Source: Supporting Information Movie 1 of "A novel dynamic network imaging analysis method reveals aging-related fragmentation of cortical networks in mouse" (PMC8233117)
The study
The authors adapt a dynamic network method from social network theory (CommDy) to brain imaging, and compare cortical networks of young (5.5 months) and aged (22 months) CBA/CaJ mice in slices containing the auditory cortex.

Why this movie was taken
It shows one spontaneous paroxysmal depolarization in a slice bathed in the GABA-A blocker SR95531. The signal analysed is flavoprotein autofluorescence, an intrinsic mitochondrial signal that follows neuronal activity, acquired at 71 frames per second through a 4X objective. The grey background is the slice image. Coloured pixels are network nodes; each colour is a different community, a cluster of pixels with correlated signals linked over time. Colours do not give brightness. Single panel; no clock, scale bar or labels visible in the frames shown. Playback interval is not stated.

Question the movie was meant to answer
How are the communities of active pixels arranged in the slice, and how does this arrangement change during one activation?

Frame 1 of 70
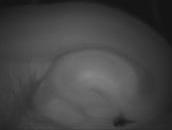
The cortex in this slice is between discharges: no pixel is yet assigned to a community, so the analysis finds no correlated activity to group. That does not mean the neurons are silent, since weak or uncorrelated firing would leave no nodes. The neocortex forms the broad outer band, running from the pial edge inward to a dark arc that is probably the subcortical white matter. The rounded tissue inside the arc is probably hippocampus, and the streaked region beside it may be fibre bundles entering the striatum.

In intact cortex, pyramidal cells excite one another within columns and along layers, while GABA-releasing interneurons keep that recurrent excitation local and brief. SR95531 blocks GABA-A receptors, so a small burst of firing can recruit its neighbours into a paroxysmal depolarization, in which many neurons depolarize and fire together. Pumping ions back then costs ATP. Calcium entry and ATP demand speed mitochondrial respiration, which oxidizes flavoproteins and raises their fluorescence. This signal typically lags firing and outlasts it, so it reports metabolic response to activity rather than spikes. The experiment asks which cortical territories respond together, and whether that grouping follows layers, columns or neither as one event develops.

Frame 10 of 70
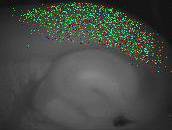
The cortex has entered the paroxysmal depolarization, and correlated metabolic activity now fills a broad stretch of neocortex. The first nodes are sparse and mostly near the pia. A streak then reaches inward, and the active territory spreads both ways along the cortex while filling in behind. With GABA-A inhibition blocked, recurrent and horizontal pyramidal axons probably carry this recruitment. The superficial start does not prove that firing began there: in other disinhibited slices layer 5 often leads, and nodes appear only once the lagging flavoprotein signal is strong and correlated enough.

Nodes reach close to the white matter on the side away from the presumed striatum, but the deep layers nearer it remain largely empty. The presumed hippocampus has none, so the event appears confined to neocortex, unless the analysis excluded it. Communities look intermingled rather than arranged as layers or columns, although compression blurs colours between neighbouring pixels. Neighbouring tissue thus joins one event without sharing one time course.

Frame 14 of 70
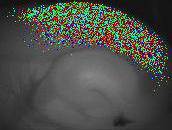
The paroxysmal depolarization is now recruiting the cortex that had lagged, more by filling in than by spreading. Nodes pack densely from pia to near the white matter over most of the active stretch. The lengthwise advance continues mainly on the side away from the presumed striatum, while the opposite end barely moves. The deep layers nearer the striatum, nearly empty before, gain nodes step by step but stay sparse. They were therefore late rather than excluded, perhaps because their excitatory input is weaker or their metabolic signal crosses the detection threshold later.

Nodes stop near the white matter, where axons pass but there are few synapses to sustain recurrent excitation, and the hippocampus still has almost none.

Communities remain mostly intermingled, but the mix is becoming more varied and less uniform: one community gathers in a deep patch midway along the cortex, and the late deep zone has its own composition. Local circuits probably differ in how their responses rise, though regrouping by the algorithm could contribute.

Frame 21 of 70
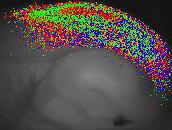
The cortex is now sorting into territories with different metabolic time courses, while recruitment continues at both ends: the far end advances further, and the tip and deep zone nearer the striatum gain about as many nodes. One community concentrates gradually in the superficial cortex nearer the striatum. Early in this interval the community of the deep midway patch spreads through much of the far half, a brief lengthwise division that fades within a frame or so. Then, in the interval's last frame, a second community claims a strip beneath the pia and much of the deep cortex nearer the striatum, and the far end takes on its own mix. The grouping thus partly follows depth and partly position along the cortex, with no clear columns.

Early-recruited tissue may be nearing its flavoprotein peak while later tissue is still rising, so neighbours sharing inputs now correlate best with each other. A stronger signal relative to noise would also sharpen the boundaries. The last switch is probably too abrupt for mitochondrial redox alone and likely includes regrouping by the algorithm.

The short life of the midway patch and its far extension argues against a stable local circuit. The late deep zone has filled further, and the hippocampus remains without clear nodes.

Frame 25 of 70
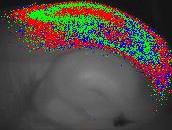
The active cortex is consolidating into fewer, larger territories rather than recruiting new tissue: its outer limits barely move, while several minor communities thin out, most sharply over the far half around the middle of this interval. The second community now dominates both lengthwise ends and much of the pial and white-matter margins. The first holds the superficial cortex nearer the striatum, and a finely intermingled core remains toward the far end.

This core-and-margin pattern suggests that the margins share a weaker or later metabolic response, probably because layer 1 and the white-matter border contain few neuronal cell bodies and the far end was recruited late. Scattered light and low signal at the edges could produce the same grouping.

The second community's superficial strip actually runs beneath a thin outer band of the first, not directly under the pia. It now reaches toward a mixed zone crossing the middle depths, which hints at columnar grouping but lacks clear borders. The late deep zone stays sparse and mixed.

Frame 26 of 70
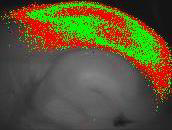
The active cortex now resolves into just two main response groups, without visibly recruiting more tissue. In one frame the minor communities almost vanish: the far core joins the first community, while the second keeps both lengthwise ends, the pial and white-matter margins and the superficial strip. Mitochondrial redox probably cannot reorganize this fast across so much cortex, so the step most likely reflects the algorithm merging communities as their signals become more alike.

The far core keeps its previous outline, however, suggesting that its boundary marks a persistent difference in metabolic time course. It now shares a community with middle-depth cortex nearer the striatum, perhaps because both respond strongly or at a similar phase; shared membership does not prove a direct synaptic link.

Between them, the middle zone still mixes both communities and joins the superficial strip, but a band of the first community beneath it separates it from the white-matter margin. It is therefore not a full-thickness column, which weakens the earlier columnar hint.

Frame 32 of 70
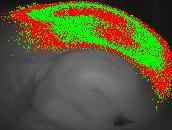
The active cortex has almost stopped spreading, with only the sparse deep zone nearer the striatum and the far tip still gaining nodes; its two response groups are gradually becoming more distinct. The far core of the first community advances stepwise toward the far end, claiming tissue held by the second. Nearer the striatum, the first community also expands through the middle depths toward the white matter. These gradual, directional shifts resemble later tissue catching up with the core's metabolic time course more than the abrupt regrouping seen before, although the algorithm's smoothing of membership over time could contribute.

The middle zone, previously mixed, now belongs mostly to the second community and forms a clearer inward extension of the superficial strip, still separated from the white matter. Because this zone lies inside densely recruited cortex, weak signal at the tissue edges cannot by itself explain the second community, as the earlier margin reading implied. Its neurons may have peaked at a different time, but membership alone cannot show whether they lead or lag.

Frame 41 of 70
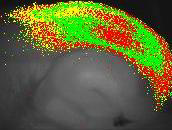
The cortex nearer the striatum is separating from the rest of the event and beginning to leave it: overall recruitment peaks midway through this interval, then the sparse deep zone there loses about a fifth of its nodes while the far end holds. A third community appears abruptly just before that peak, peppered through that end and concentrated in the adjoining part of the superficial strip. It then spreads more slowly into the first community's superficial patch. The abrupt onset probably reflects regrouping by the algorithm, but its regional bias, gradual growth and the node loss beside it suggest a real divergence in metabolic time course. Perhaps this tissue is leaving its flavoprotein peak sooner, as ATP demand falls; membership alone cannot show decline.

The third community is much sparser at the far end, so the two ends, earlier grouped together, probably did not share one lasting response. The superficial strip splits along its length, its far half staying mostly with the second community at first but becoming evenly mixed by the end. The second persists more firmly in the middle zone, and the first in the far core and middle-depth cortex nearer the striatum.

A few isolated nodes also appear in the presumed hippocampus. The analysis therefore did not mask it out, which supports its near-absence from the event as real, though so few nodes need not mean neuronal firing there.

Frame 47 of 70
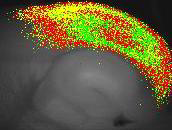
The cortex is probably recovering from the end nearer the striatum: its sparse deep zone loses nearly half its nodes and its tip about a third, while the far end thins less and the interior stays full. The deep zone was recruited late and thins early, which fits a weak response falling below detection as ATP demand eases. Re-reduction may help too: in hippocampal slices, a late fall in flavin fluorescence below baseline almost disappears without external calcium [PMC7870136].

The third community meanwhile takes over the superficial patch nearer the striatum, then runs along the superficial cortex toward the far end. It breaks into both strongholds of the first community, gradually at first and then sharply in one frame near the end. In that same frame the second community regains ground at the tip and in the adjoining part of the superficial patch. The first community was therefore less stable than I suggested.

In the deep cortex nearer the striatum the third community also gives way to the second, so it does not mark that whole end as a separate unit. A declining phase passing from superficial to deeper cortex could explain part of this, though the return of the second community at the tip fits it poorly and regrouping by the algorithm may contribute to the faster step.

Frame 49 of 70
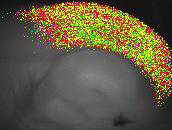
The cortex loses most of its territorial grouping while staying active: nodes still fill the neocortex densely, although the end nearer the striatum keeps withdrawing and its sparse deep zone loses about two fifths of its remaining nodes. The change begins mildly, with the second community replacing the third in its superficial patch nearer the striatum and the third spreading into the first community's strongholds. Then, within one frame, all three main communities intermingle across depth and length, and minor ones reappear, most clearly in the sparse deep zone nearer the striatum and along the white-matter margin.

As the metabolic response flattens or begins to fall, the shared signal that made neighbours correlate probably weakens, so local differences and noise weigh more, much as at onset. The single-frame step is too fast and widespread for mitochondrial redox alone and probably includes regrouping by the algorithm. It does not show that synaptic connections broke.

Some bias survives: the first community is still richer at mid-depth and in the far core, the second nearer the striatum, and the third in the middle and far half. The third community now occupies all depths, which weakens my suggestion of a decline passing from superficial to deep cortex.

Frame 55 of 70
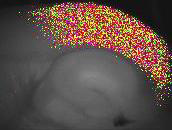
The cortex is now recovering mainly at the end nearer the striatum while its interior stays active. That end's tip loses about two thirds of its nodes and the sparse deep zone beside it nearly empties. The far end and its pial margin thin later and much less. Tissue recruited late or sparsely is again losing detection first, as expected if weaker flavoprotein responses drop below threshold as ATP demand falls. The interior also looks slightly looser by the end, so decline may be starting there too, though node density does not measure signal amplitude.

The first community loses its mid-depth and far-core strongholds over several frames, becoming a scattered minority. One minor community briefly gathers in the superficial cortex nearer the striatum, but for only about one frame, so it is probably a fluctuation in grouping rather than a circuit. The lengthwise bias of the second and third communities evens out within a few frames. The surviving biases I noted were therefore short-lived. The second and third communities remain, finely mixed with more minor ones through all depths. This slower erosion fits the fading of a shared metabolic signal, leaving local differences and noise to set membership, better than one abrupt regrouping does. No retreat by layer or column is evident.

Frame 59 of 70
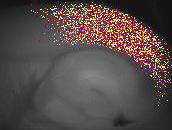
The cortex is now recovering more broadly, with the active territory contracting from both ends toward its middle. The tissue nearer the striatum withdraws most: its deep zone is empty, and the dense boundary retreats through nearly the full depth, faster in the second half of the interval. The far end thins too, and the pial and white-matter margins lose about a quarter of their nodes. The interior loosens at all depths, with more gaps between nodes, supporting the earlier hint that decline was not confined to the edges.

Lengthwise, this roughly reverses recruitment: tissue that joined late leaves early, as expected if the late, sparsely recruited ends had the weakest flavoprotein response and cross threshold first as ATP demand falls and flavoproteins become reduced again. Falling correlation could also remove nodes while some metabolic signal remains.

The first community almost vanishes at the start of the interval, and within that one frame a formerly minor community nearly doubles its share throughout the tissue, more likely regrouping than a new circuit. Communities stay finely intermingled, with minor ones most evident at the thinning ends. No layer or column retreats as a unit, so recovery seems graded by response strength rather than organized by community.

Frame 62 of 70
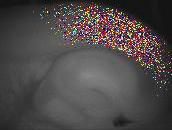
The cortex is losing the last of its shared response grouping as recovery spreads through the active territory. Nodes thin progressively at all depths. The end nearer the striatum withdraws furthest, leaving its deep zone empty and only scattered superficial nodes, while the far tip and the pial and white-matter margins also retreat. The most persistent tissue is the middle stretch and adjoining far half, which includes much of the old far core, as expected if a stronger flavoprotein response takes longer to fall below detection.

The larger communities lose ground to many small ones without disappearing, most noticeably partway through the interval and now in the interior as well as at the thinning ends. As ATP demand eases and flavoproteins are reduced again, the common signal probably fades, leaving local differences and noise to set membership. The faster step may include regrouping by the algorithm. This variety therefore need not mean that new circuits have formed, and still no layer or column recovers as a unit.

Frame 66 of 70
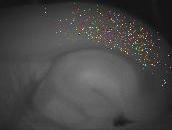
The cortex is rapidly losing detectable correlated activity throughout the active territory, the fastest phase of recovery so far: about four fifths of the node-covered area disappears. Thinning is mild at first, then steepens, until scattered nodes remain where the interior was packed. Tissue drops out everywhere, but not equally. The cortex nearer the striatum, the far tip and the pial margin keep about a tenth of what they had, apart from a small isolated cluster at the near tip, while the middle depths of the far half keep about a third.

Contraction from the ends and surface therefore continues beneath the general loss. Much of the interior probably had similar flavoprotein responses, so a gradual return toward the reduced state could take many sites below detection almost together, the strongest last. Falling correlation would have the same effect, so node loss need not mean metabolism is back to rest.

Midway, the many small communities vanish in a single frame and a few larger ones take over among the surviving nodes, finely mixed. This reverses the earlier fragmentation too abruptly for a return of shared metabolism and is probably regrouping by the algorithm. In the final sparse nodes, compression hides which community each belongs to. No column outlasts the others, but the middle depths outlast the pial margin.

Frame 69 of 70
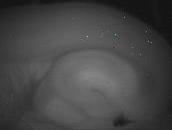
The cortex has almost returned to its state before the discharge, with about a dozen nodes left and no territory that still responds as a group. Nodes thin through the full depth first, then survive only in scattered patches. The end nearer the striatum and the far tip empty, leaving isolated nodes in the middle stretch and far half, from near the pia to the deep layers. Some hold their place over the last frames while others come and go, so they probably reflect residual or chance correlations rather than a surviving circuit.

Firing probably ended well before this. In other disinhibited slices, calcium-activated potassium currents and synaptic depression help stop a discharge, and GABA-B receptors, which SR95531 spares, can contribute. What fades here is the slower metabolic response, as pumps restore ion gradients and flavoproteins become reduced again. The steep final loss may also reflect a detection threshold or the end of the analysed period. With no lasting layer or column pattern, the communities look like transient states of one event.

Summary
In cortex, pyramidal cells excite one another, and GABA-releasing interneurons normally keep that excitation local and brief. With GABA-A receptors blocked, a small burst can recruit most of the local cortex. Flavoprotein autofluorescence then reports, with a lag, the mitochondrial response to calcium entry and ATP demand. Times are frame numbers because the playback interval is unknown.

At frames 1–3 the cortex had no nodes. By frame 10 it had entered the paroxysmal depolarization, with the first nodes mostly near the pia. Recruitment spread lengthwise, filled most of the depth by frames 14–21 and peaked at frame 38. The presumed hippocampus was almost spared; the few nodes there (frames 38–47) show it was not masked. Intermingled communities sorted into territories by frames 21–25 and into two main groups at frame 26. A third appeared at frame 37 and spread superficially by frame 47. Territories blurred from about frame 43 and largely dissolved at frame 49. Withdrawal began nearer the striatum after frame 38 and involved both ends by frame 55. Most of the interior then thinned quickly (62–66), with the middle depths of the far half lasting longest, leaving about a dozen nodes at frame 69. Late-recruited tissue tended to leave early. This fits flavoproteins becoming reduced again as ATP demand eased, although nodes report correlation rather than amplitude.

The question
The movie answers partly. It clearly shows that arrangement changes within one activation: communities are intermingled during recruitment (frames 10–14), form large contiguous territories in the middle (frames 25–47), and intermingle again as the response fades (frames 49–66). The territories partly follow depth and partly position along the cortex. At frame 41, for example, the first community holds the far core and middle depths nearer the striatum, while the second holds the middle zone between them and much of the margins. None is a clean layer or full-thickness column.

It cannot show whether these territories are stable circuits, because some switches (at 21, 26, 37, 46, 49, 56 and 64) probably include regrouping by the algorithm. The far end also partly leaves the field of view, so its true limit is unknown. The study's other movie, from another slice, never forms territories as distinct as these, but one event per slice without age labels cannot support an age comparison.

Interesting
1. The middle zone held the second community inside densely recruited cortex (frames 32–41), with the first on both sides. It could be a local circuit or cortical area with different response timing. Confidence is moderate for the pattern and low for the cause. Compare raw time courses across repeated events, then stain the slice for area and layer markers.

2. The deep cortex nearer the striatum was recruited late, stayed sparser than the core, thinned from about frame 38 and was nearly empty by frame 55. Its recurrent excitation or mitochondrial response may be weaker. Confidence is high for the pattern, but a detection threshold could explain it. Record neurons there and in the core during imaging, and map cytochrome oxidase.

3. Territories dissolved by frame 49 while more than four fifths of the peak node-covered area remained. Local metabolic recovery may vary once the shared drive fades. Confidence is low, because regrouping probably contributes. Reanalyse with other CommDy settings and with shuffled data, and image calcium alongside flavoproteins to see whether firing loses its coordination at the same time.

